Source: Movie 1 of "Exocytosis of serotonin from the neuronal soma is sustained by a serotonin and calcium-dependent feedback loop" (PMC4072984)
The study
The authors isolate serotonergic Retzius neurons of the leech Hirudo verbana, keep them in culture, stimulate them electrically through an intracellular microelectrode, and image intracellular calcium and exocytosis in the soma (60-80 µm across).

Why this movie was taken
It records calcium with one stimulation pattern, 10 impulses at 20 Hz (500 ms in all), applied at 0 s; a companion movie of the same neuron uses 10 impulses at 1 Hz. The neuron was injected with Fluo-4, a dye that brightens when calcium rises. It is a single panel: a surface plot of Fluo-4 fluorescence made from an equatorial image of the soma. The two floor axes are image coordinates (44.9 by 47.9 µm); height and colour show relative change in fluorescence (axis 0.0 to 0.4). No colour bar is visible; blue appears to be low and green higher. Images were taken every 100 ms; the yellow clock runs from 00:00 to 00:19 s.

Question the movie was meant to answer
Does calcium in the soma change after the train, and if so where, when and for how long?

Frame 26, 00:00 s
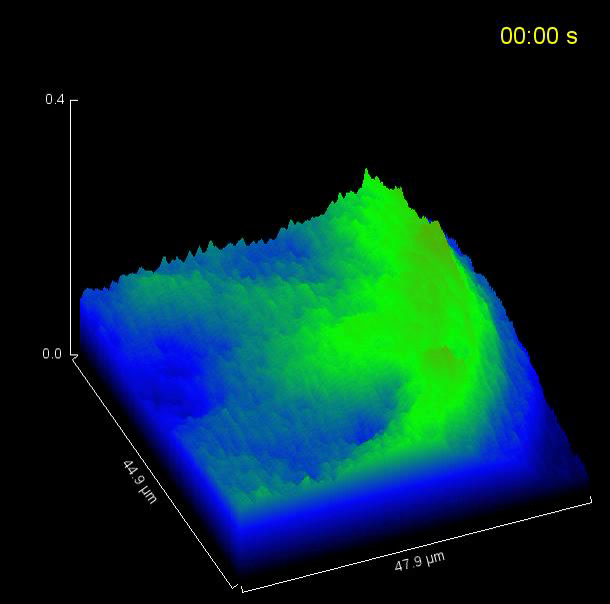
The ten-impulse train is loading the soma of this leech Retzius neuron with calcium, from the rim inward. The cell packs serotonin into clusters of dense-core vesicles that rest in the soma away from the plasma membrane (PMC4455765, PMC3432928). Impulses open voltage-gated calcium channels, so calcium enters at the membrane; buffers, pumps and organelles limit its inward spread, while ryanodine receptors on the endoplasmic reticulum can amplify it by calcium-induced calcium release. The experiment asks whether ten impulses within 500 ms load the soma with enough calcium to engage those deeper steps.

For more than a second before the train the soma rests, with Fluo-4 at the floor of the scale everywhere, including along the rim. The first image that changes, about 0.15 s after clock zero, is steeply graded: about 0.05 in a crescent of peripheral cytoplasm, but below 0.01 in the soma 30 µm or more inward. By about 0.3 s, still within the train, the crescent reaches 0.17 and the deep soma 0.09, so the interior is catching up. That order fits entry beneath the membrane followed by inward spread, probably with release from internal stores. Because the rim was flat at rest, the crescent is not a resting pattern. Two hollows, one deep in the soma, lag behind their surroundings.

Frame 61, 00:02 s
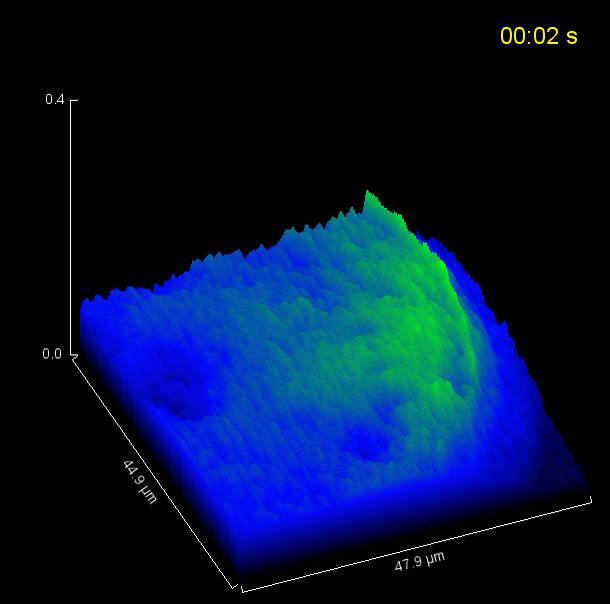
The train drives a calcium transient through the whole imaged soma, and the neuron then clears about two thirds of it by 2.8 s. Fluo-4 peaks at about 0.6 s, just after the train ends, near 0.34 along the peripheral crescent and 0.24-0.30 in the interior, so the deep soma has almost caught up with the rim. It then falls everywhere together, reaching half its peak at about 2 s in rim and interior alike.

The early gradient fits entry through voltage-gated channels beneath the membrane. Buffered calcium would probably diffuse too slowly to fill tens of micrometres in half a second, so ryanodine-receptor release probably amplifies it inward; in these neurons, blocking that release and emptying the endoplasmic reticulum cuts the fast transient by about 40% (PMC8836226). Out-of-focus light from cytoplasm above and below could also contribute. Uptake into endoplasmic reticulum and mitochondria and extrusion across the membrane probably drive the decline.

Two hollows stay lower throughout, suggesting regions with less responsive cytoplasm or different dye loading.

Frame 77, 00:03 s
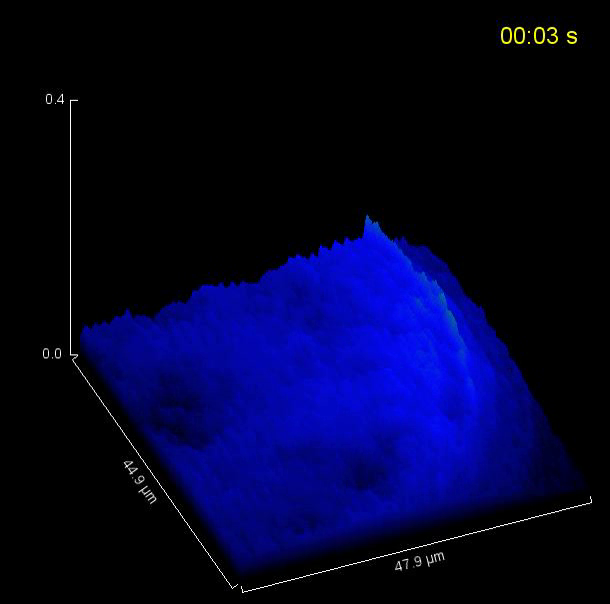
The soma keeps removing the calcium that the train loaded into it. Fluo-4 falls over the whole imaged cytoplasm, from about 0.12 to 0.07 along the peripheral crescent and from 0.10 to 0.05 in the interior, with no second rise to suggest renewed release from the endoplasmic reticulum.

The interior approaches the floor first, leaving a faint rim along the crescent. Since interior and crescent drop by roughly equal amounts, this apparent retreat mainly reflects the crescent's higher starting level, rather than calcium moving outward. Pumps in the endoplasmic reticulum, mitochondrial uptake and extrusion at the plasma membrane probably share the work, but Fluo-4 cannot tell them apart.

In Retzius neurons, somatic serotonin release usually starts tens of seconds after stimulation and lasts for minutes (PMC3432928). If that holds here, this brief transient would act as a trigger, with later steps sustaining release; exocytosis itself is not imaged.

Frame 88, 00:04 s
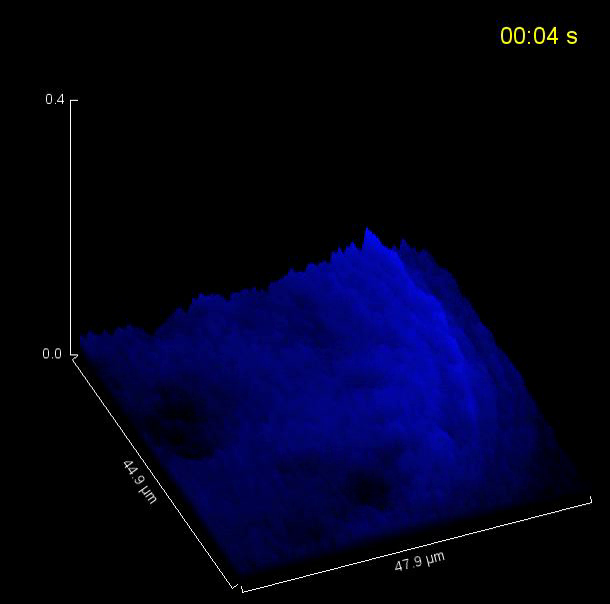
The neuron is still removing calcium at much the same pace for the amount that is left. Fluo-4 sinks by about 0.02-0.025 through the interior and along the peripheral crescent, leaving roughly 0.03 and 0.05, with no rebound or travelling wave. A second round of calcium-induced release large enough to spread through the imaged cytoplasm therefore seems unlikely, though small local release could go unseen.

The pattern of the fall says something about clearance. If the plasma membrane alone removed calcium, the periphery should empty first and the deep cytoplasm lag. Instead the interior falls alongside the crescent, and proportionally a little faster, losing about 40-50% while the crescent loses a third. So endoplasmic reticulum and mitochondria throughout the soma probably take up calcium locally. The fall is smaller per second than earlier because less calcium remains: the fraction cleared per second has not dropped, so the pumps and organelles show no sign of tiring.

The two hollows persist, which favours fixed differences in cytoplasm or dye over local calcium events.

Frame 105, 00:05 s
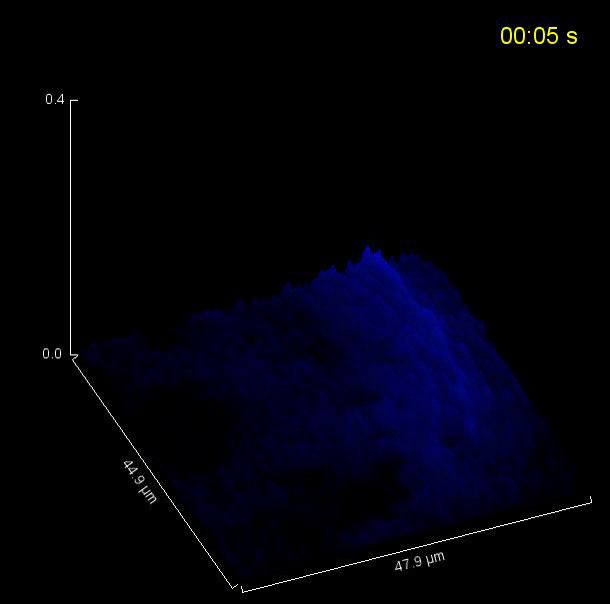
The neuron has now brought calcium in much of the deeper soma close to the zero of the scale, more than five seconds after the train, while the peripheral crescent stays modestly raised at about 0.027. Fluo-4 falls by roughly 0.02 in both regions, with no lasting rebound or inward wave.

The near-equal drop matters: if every region cleared calcium in proportion to its remaining excess, the crescent should fall more in absolute terms. A fixed offset at the rim cannot explain its persistence, because the crescent lay at the floor before the train. Calcium there may be cleared proportionally more slowly, perhaps because of buffering or residual release. Alternatively, a common downward drift, such as dye bleaching or an undershoot of resting calcium, may be subtracting the same amount everywhere, so near zero need not mean exactly resting calcium. The low regions spread as surrounding cytoplasm reaches the floor, which probably reflects general clearance rather than new local sinks.

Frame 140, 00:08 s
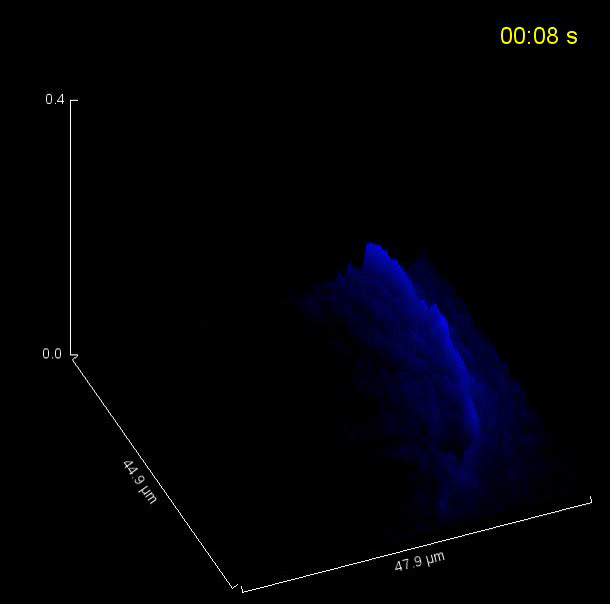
The soma's periphery now gains calcium while its interior keeps losing it, so the two regions are no longer following one common decay. Fluo-4 first sinks throughout, until most of the deeper soma reaches the floor and the crescent is down to about 0.02. Just before 7 s the crescent turns upward along its whole length and narrows to a ridge a few micrometres wide, reaching about 0.033 at 8 s. The gain is small, less than 0.015, or a few per cent of the train's peak.

Coming seconds after the train, the rise probably needs a delayed source. In these neurons, serotonin released from the soma activates its own receptors and, through phospholipase C and IP3, releases calcium from peripheral endoplasmic reticulum (PMC4455765). Late channel entry is a weaker candidate, because voltage clamp found no transmembrane calcium flow after the train (PMC8119753). Yet large-scale exocytosis usually starts tens of seconds after stimulation (PMC3432928), so a rise at 7 s would need early release from vesicles near the membrane. Release is not imaged, and a slight shift of the cell's edge or of focus could also create such a narrow ridge.

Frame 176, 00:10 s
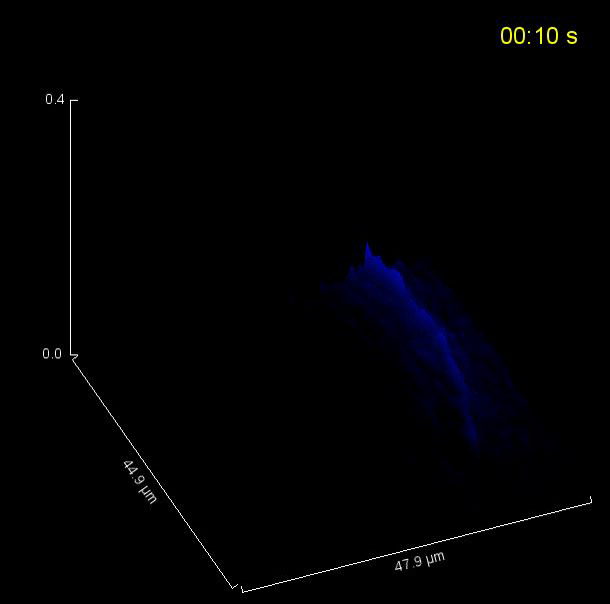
The peripheral cytoplasm holds its late calcium elevation steady near 0.033 until almost 10 s, while the cytoplasm just inside it slowly loses its last excess. This is therefore a sustained, localised rise rather than a brief flicker. It would fit continued release from peripheral endoplasmic reticulum offsetting clearance; the source cannot be identified here. The ridge holds its place to within a fraction of a micrometre, so a sideways movement of the cell edge is less likely, though a change in focus is not excluded.

From just before 10 s the crescent loses about half of this signal within roughly a second, falling to about 0.016, and the remaining inner band and the faint outer flank dim with it. The stretch around and beyond the crescent's bend reaches the floor while the other end stays near 0.03. If supply weakened, ordinary clearance could account for this: the fall, about 0.02 per second, is no steeper than the decline of the train's load around 5 s. The loss is largest where the signal was highest, which an even change in illumination would not predict, but a small focus change could contribute.

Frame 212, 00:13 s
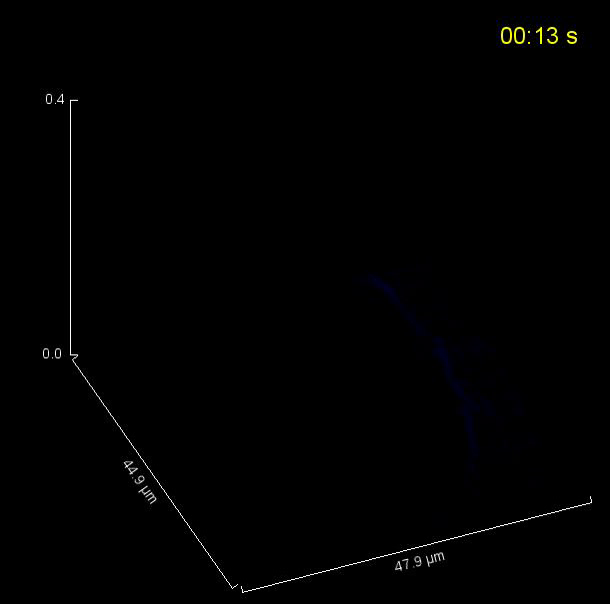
The peripheral cytoplasm regains part of its late calcium elevation and then loses nearly all of it. Fluo-4 along the crescent reaches a low of about 0.013 at 11 s, recovers to 0.022 by about 12 s, and spreads again around the bend of the soma's edge, while the interior stays at the floor. The dip at 10-11 s was therefore not the end of supply: a source, perhaps peripheral endoplasmic reticulum, probably strengthened again.

Shortly after 12 s the whole crescent falls almost together, by about 0.016 within half a second, and by 13 s it retains only a trace of about 0.001-0.002. If supply stopped, pumps and mitochondria would lower calcium, but this fall is about twice as steep as clearance of the train's load at similar signal levels. A focus, illumination or cell-position change is therefore a serious alternative, especially since the interior, already at the floor, cannot show whether it fell too. The elevation had lasted about six seconds, with one dip; what caused this fall remains uncertain.

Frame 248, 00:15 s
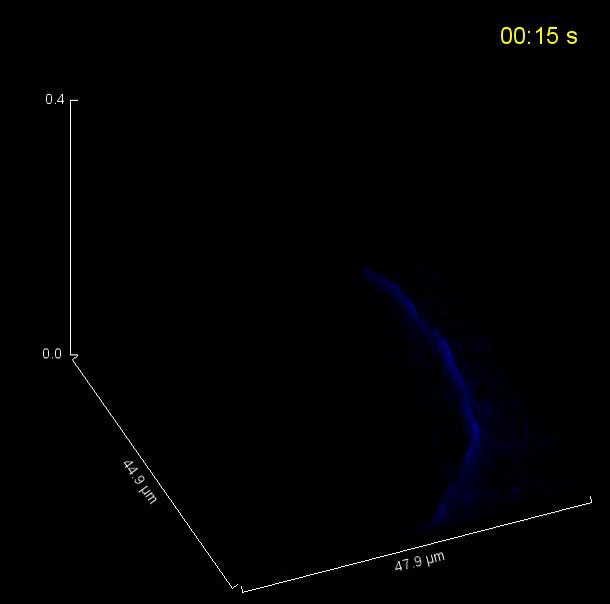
The soma's peripheral calcium signal returns, climbs for about two seconds and then partly falls again. Fluo-4 rises along the whole crescent from near zero to about 0.012 within half a second, continues in steps to about 0.024 near 15.4 s, then drops to 0.014 in less than half a second. Almost all of the interior stays at the floor.

One reading is that peripheral endoplasmic reticulum releases calcium in repeated pulses, since IP3 and ryanodine receptors can produce oscillations in other cells. But no origin or travelling front is visible, and the faint outer flank and a thin inner band brighten and dim with the crescent, so a shared focus or movement change may contribute to the swings. A uniform illumination change is a poorer explanation, because the signal has moved along the membrane: the stretch beyond the bend is now stronger than at 8 s, whereas the end that dominated then has only about half its former level. That redistribution could be local differences in release, or a slight tilt of the cell. A weak peripheral signal that waxes and wanes is better supported than a regular oscillation.

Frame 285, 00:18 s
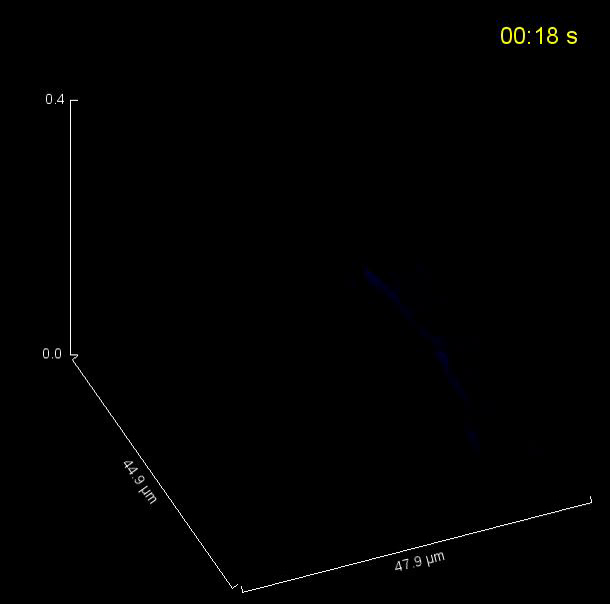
The peripheral cytoplasm loses its late calcium excess, apart from a weak, patchy return at the end. Fluo-4 along the crescent holds near 0.013-0.015 until about 16.5 s, shifting toward its bend and the stretch beyond while the other end weakens. It then fades into 17 s and reaches the floor along its whole length by about 17.5 s, where it stays for more than half a second. For that time the soma looks as it did before the train.

Failing release from peripheral endoplasmic reticulum would let pumps and mitochondria win, and the pace of the fall, up to about 0.02 per second, is within what the neuron managed when clearing the train's load. Focus or movement could still contribute to so small a change.

By 18 s a faint trace of a few thousandths returns along one part of the crescent, while the bend and the end beyond it, the strongest part at 16 s, stay near the floor. This uneven return could be small local release, but a slight tilt or shift of the cell would also fit. The interior shows no new rise.

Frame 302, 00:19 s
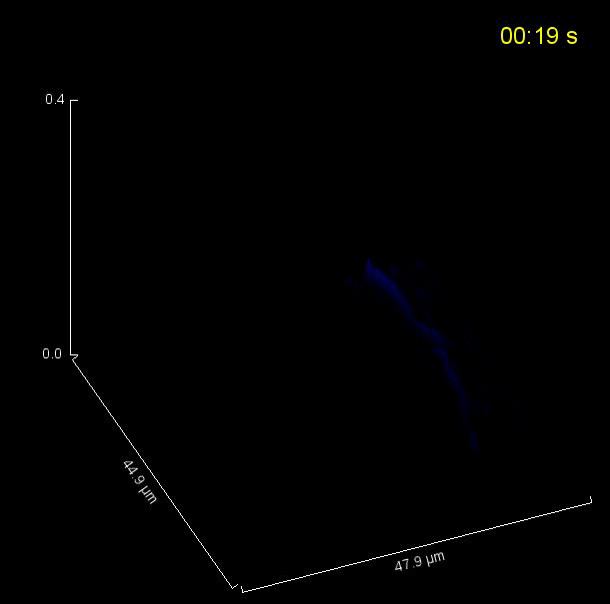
The soma's peripheral cytoplasm regains a weak calcium signal as the recording ends, while the deeper soma stays at the floor. Over about a second, Fluo-4 along the crescent grows unevenly, by at most about 0.008: it strengthens mainly at the end away from the bend, the part that dominated at 8-12 s, while the middle wavers before joining into a thin ridge that stops near the bend. The stretch beyond the bend stays at the floor.

A renewed rise long after the train again suggests intermittent supply, perhaps from peripheral endoplasmic reticulum driven by a serotonin-receptor feedback loop. The uneven growth argues against a purely uniform illumination change, but tilt, focus or noise could explain so small a gain.

Overall, the train evokes a fast calcium transient throughout the imaged soma, down to about a tenth of its peak by 5-6 s, then a weak, fluctuating peripheral signal from about 7 s whose end is not recorded. That late signal could sustain exocytosis near the membrane; linking the two requires imaging release.

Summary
The Retzius neuron turns a short burst of impulses into a calcium signal across its cell body. Before the train, Fluo-4 lies flat at the floor of the scale. Impulses open voltage-gated calcium channels, and calcium appears first at the periphery: about 0.05 along the rim against less than 0.01 deep in the soma in the first image that changes. The interior then catches up within about half a second, to a peak near 0.6 s of about 0.34 at the rim and 0.24-0.30 inside. That spread probably includes calcium-induced release, which supplies about 40% of the fast transient in these neurons (PMC8836226), although out-of-focus light could add to it. The signal halves by about 2 s and is near a tenth of its peak by 5-6 s. Interior and periphery fall together, so organelles throughout the soma probably take part in clearance.

Just before 7 s the two regions separate. The interior sinks to the floor of the scale, while the crescent gains a narrow, weak excess of at most about 0.033. It holds until almost 10 s, dips at 11 s, almost vanishes at 13 s, recovers to 0.024 near 15.4 s, reaches the floor from about 17.5 to 18.2 s and returns faintly at one end by 19 s. Release from peripheral endoplasmic reticulum is the leading candidate, but the movie does not identify the source. Exocytosis was not imaged.

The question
The movie answers the question largely. Somatic calcium does change: from a flat pre-train baseline, the frames within 00:00 show a large rise that starts at the periphery and fills the imaged soma, and those from 00:01 to 00:05 show its decline. That part is clear. The 00:08 and 00:15 frames show a later signal confined to the peripheral crescent, about a tenth of the first peak or less, and the 00:19 frame shows it weak but present, so its end is not recorded. Its position is stable, but its fluctuations may partly reflect focus or movement. In the companion movie of the same neuron, ten impulses at 1 Hz give separate transients that are strongest at the rim and never lift the deep soma above 0.1, so the 20 Hz timing matters for filling the soma. Its scale starts at 0.1, so it cannot show whether a weak late rim signal also follows 1 Hz. One neuron does not establish the rule.

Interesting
First, peripheral calcium rises again from about 7 s while the interior falls. In these neurons, serotonin autoreceptors drive IP3-mediated release beneath the membrane, and blocking the receptors or phospholipase C abolishes the slow peripheral signal (PMC4455765); no calcium current was found after the train (PMC8119753). The puzzle is timing: large-scale exocytosis usually starts tens of seconds after stimulation (PMC3432928), so a rise at 7 s may reflect early release from vesicles near the membrane, or another source. I am moderately confident in the peripheral excess, less in its cause here. Imaging release in this same early window, with and without a serotonin-receptor blocker, would test it.

Second, the late signal dips and recovers over seconds and shifts along the membrane, first strongest at one end, later near the bend, then at the first end again. It could be pulsed local release. The whole crescent often changes together, and tilt or focus could mimic the shifts, so confidence is low. A calcium-insensitive reference dye and fast imaging at several depths would separate calcium pulses from movement.

Third, two interior regions stay low during both the rise and the decline. The larger, roughly 10 µm across, lies close to the centre of the rim's curvature, so it could be the nucleus; the smaller lies about 10 µm beneath the membrane and could be a vacuole or cytoplasm poor in release sites. I am fairly sure they are fixed, but not what they are. Nuclear and endoplasmic reticulum dyes, followed by electron microscopy of the same cell, would identify them.

